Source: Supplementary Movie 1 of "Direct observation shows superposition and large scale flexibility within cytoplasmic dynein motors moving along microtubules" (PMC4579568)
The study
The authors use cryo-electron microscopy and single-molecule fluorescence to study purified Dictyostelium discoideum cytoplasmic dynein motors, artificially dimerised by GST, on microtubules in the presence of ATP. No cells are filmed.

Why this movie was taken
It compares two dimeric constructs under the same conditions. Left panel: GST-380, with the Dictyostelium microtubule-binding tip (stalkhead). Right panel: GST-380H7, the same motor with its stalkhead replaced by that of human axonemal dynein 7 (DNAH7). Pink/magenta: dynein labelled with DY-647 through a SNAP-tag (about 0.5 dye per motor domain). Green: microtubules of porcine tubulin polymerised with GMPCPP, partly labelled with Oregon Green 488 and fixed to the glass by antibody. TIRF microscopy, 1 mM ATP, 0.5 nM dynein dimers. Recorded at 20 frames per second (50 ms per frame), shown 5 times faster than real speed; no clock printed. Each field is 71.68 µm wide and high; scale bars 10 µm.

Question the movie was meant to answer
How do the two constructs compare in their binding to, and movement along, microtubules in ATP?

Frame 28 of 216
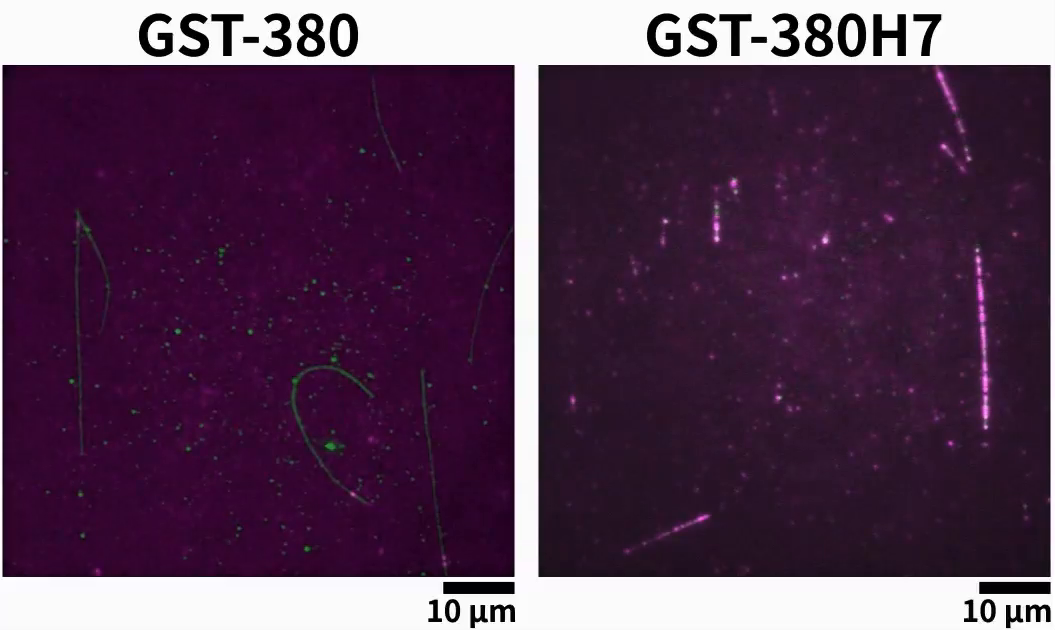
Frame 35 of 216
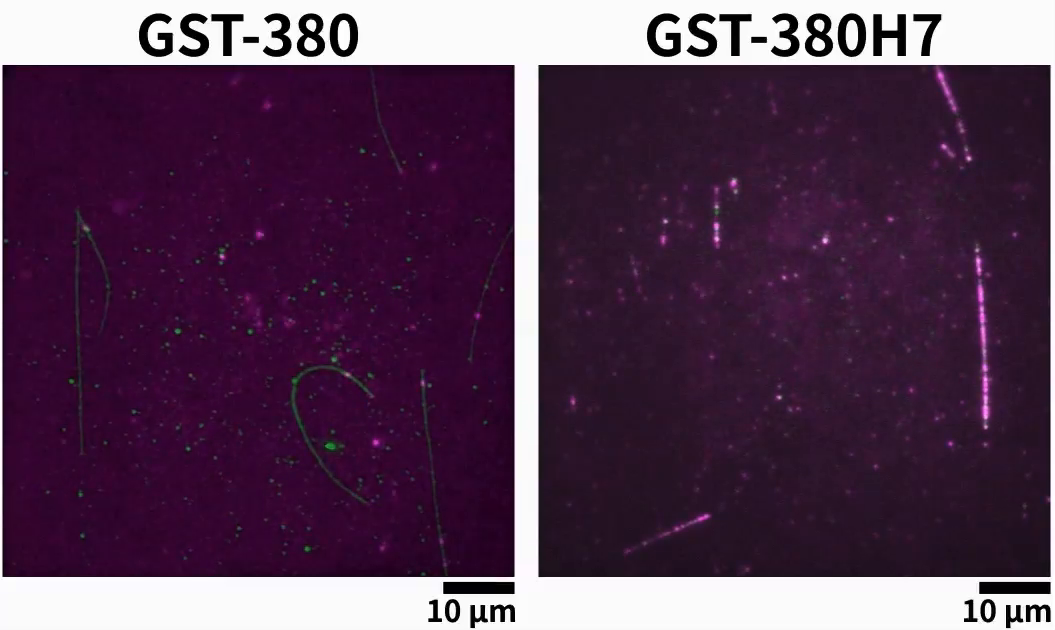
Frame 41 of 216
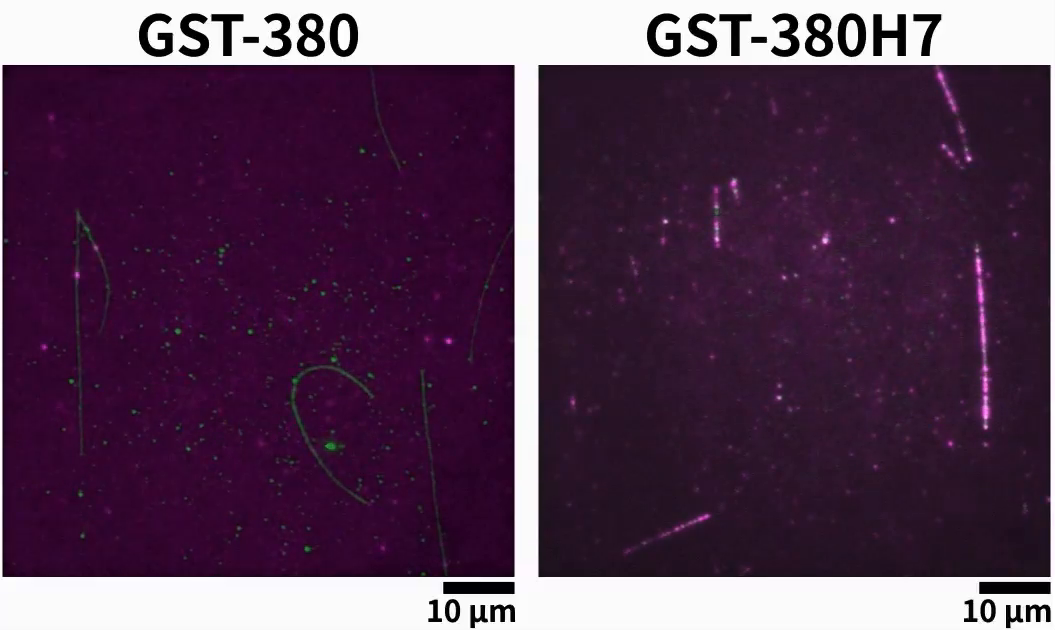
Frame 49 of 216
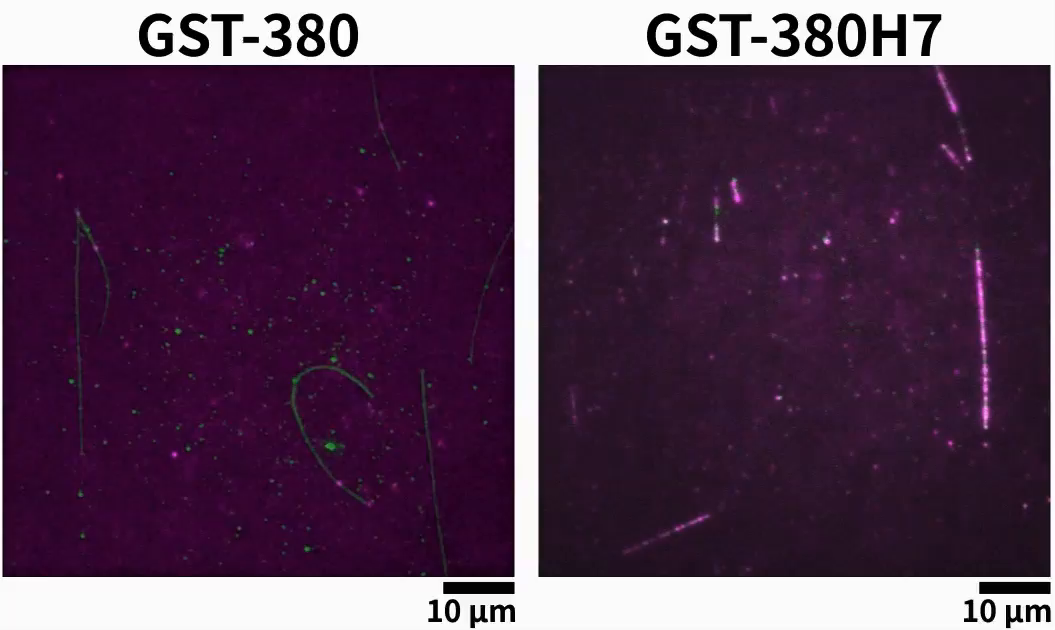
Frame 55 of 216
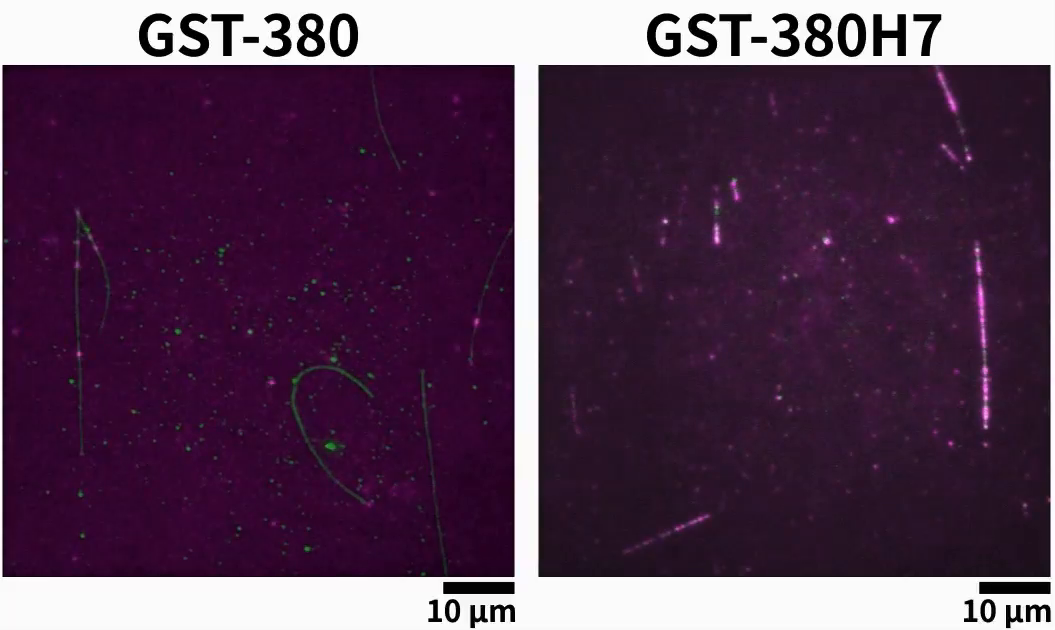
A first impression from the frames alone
The end-of-track dynein accumulation lengthens, then contracts toward the tip. Seen: the bright zone at the lower end becomes longer and brighter up to about frames 130-160. It is then a shorter bright patch by about 173-193 and a compact spot at the tip by about 203-216, while the coat upstream thins. The notes record only that this end stays bright. Established: in crowded motor traffic, slow exit at a track end can make a dense zone whose edge moves back when arrival exceeds exit and retreats when supply falls. Inference: the zone may be such a traffic jam, with its length reporting the balance between arriving and leaving motors, so its growth and shrinkage could give an end-release rate for this stalkhead. Bleaching without replacement could also produce the late contraction.

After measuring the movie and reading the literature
One microtubule end stays bright with dynein
On one microtubule, labelled dynein drifts toward one end, slows there and stays bright while the coat behind it fades, but a second microtubule does not repeat this, and the movie cannot show whether a traffic jam, fading dye or a chance cluster is the cause.

Dynein walks toward the minus end of a microtubule. If motors arrive faster than they leave, they should collect there, and in a true jam the crowd's upstream edge should shift with supply. The first reader proposed this for one GST-380H7 filament.

What speaks against it comes first. The behaviour appears on 1 of 2 microtubules whose drift can be resolved: the other does not slow at its end and loses enrichment, 2.25 to 1.22. Simulated jams and closed ends give a compact spot of 2-5 pixels, whereas the observed late zone has a half-width of 19. I therefore also withdraw simple end-holding plus bleaching as a full account. The zone's edge retreats at walking speed, but that does not discriminate, because the estimator could not follow the simulated jams. Departure and bleaching cannot be separated.

What is seen on the main microtubule is this. Beads drift toward the lower end at about 0.146 pixels per frame, so it is the minus end by inference. Drift falls to 0.066 in the last 40 pixels. The filament as a whole loses nearly half its signal, yet the last 25 pixels stay nearly level until about frame 168, and their brightness relative to the rest climbs from 1.18 to 1.93. The late shortening is sound, about 4.9 to 1.4 um from frame 145 to 216.

The reported growth is not confirmed. Zone length fluctuates from the start and the peak is flat. A dim notch near the tip fills in, but its entire net rise falls on the video's 24-frame refreshes, so its timing is uncertain.

The best-supported reading is that an uneven bright group, already near the end at the start, creeps into a hindered end while label fades everywhere. Ordinary exit with no holding predicts too little enrichment, 1.24 against 1.87, and no slowing, although an earlier simulation left it less than two standard deviations away. Hindrance is thus favoured on this one filament; its cause is untested, and static tubulin speckles may lower the measured drift.

The paper's own dense kymograph shows the same drift and fading without a filament end, and its text notes dimers on flared ends without analysing them. Retention of human dynein complexes at minus ends is already reported, and jams are reported for kinesins. What remains is one suggestive filament, and no release rate can be taken from it.

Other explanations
True traffic jam whose length reports arrival minus exit, 15%: for - drift halves near the end on A, coverage is dense; against - no progressive upstream growth, flat peak, simulated jams too compact (only 13-lane models with a few densities tried), not on C. Chance bright cluster plus bleaching with ordinary exit, 20%: for - patch present from frame 1, patchy coat, broad zone like free exit, C and D lose enrichment, and the first simulation put A only about 1.8 sd above free exit (sd 0.37); against - second simulation puts it about 3.5 sd above, free exit does not slow at the end. Local landing in the end zone, 5%: not excluded, no landing test was possible in the dense zone. Compression, clipping or static green speckle producing most of it, 5%: persistence survives on keyframes, but speckle contribution to the slow drift is untested. Drift or focus: tip boundary and static spot at y 444 do not move.

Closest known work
Nearest opened: PMC4158905 (passages read): human dynein-dynactin-BICD2N runs often end at the minus end, 'where they could be retained'. Same: processive dynein at minus ends in vitro. Different: single complexes with adaptor; here adaptor-free chimeric GST dimers in a dense micrometre-scale zone on one filament, retention itself not proven. PMC6139881 (passages read): kinesin-1 crowding theory, says predicted traffic jams and domain walls were observed (its refs 13, 14). PMC7018031 (passages read): kinesin-II slows modestly at high density. PMC3341076 (kinesin-8 traffic jams): not in the open collection, known only by citation. PMC6200392 (abstract only): PRC1/Kif4A plus-end tags. PMC6978368 (searched): Dictyostelium/axonemal-MTBD chimera, no matching end-accumulation passage. Left as new: only the 1-of-2 slow, bright end zone of adaptor-free dynein.

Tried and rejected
End-holding plus bleaching as a full explanation: rejected on zone shape. Edge speed as evidence against a jam: withdrawn, estimator floors on compact zones. Exit rate from a mass budget: total end loss about 0.0053/frame, of which label loss may be half, not separable; interval values vary 0.0022-0.0085. Red-minus-green: blocky chroma. Red channel length: near-clipping. Drift near the top of A: inconsistent (-0.10 to 0.20). Movie 2 correlation: too weak. Frame time: 50 ms per file frame gives 0.41 um/s; 30 frames/s playback at 5x gives about 0.12 um/s, nearer Table 1's 0.19; inferred, so rates stay per frame.

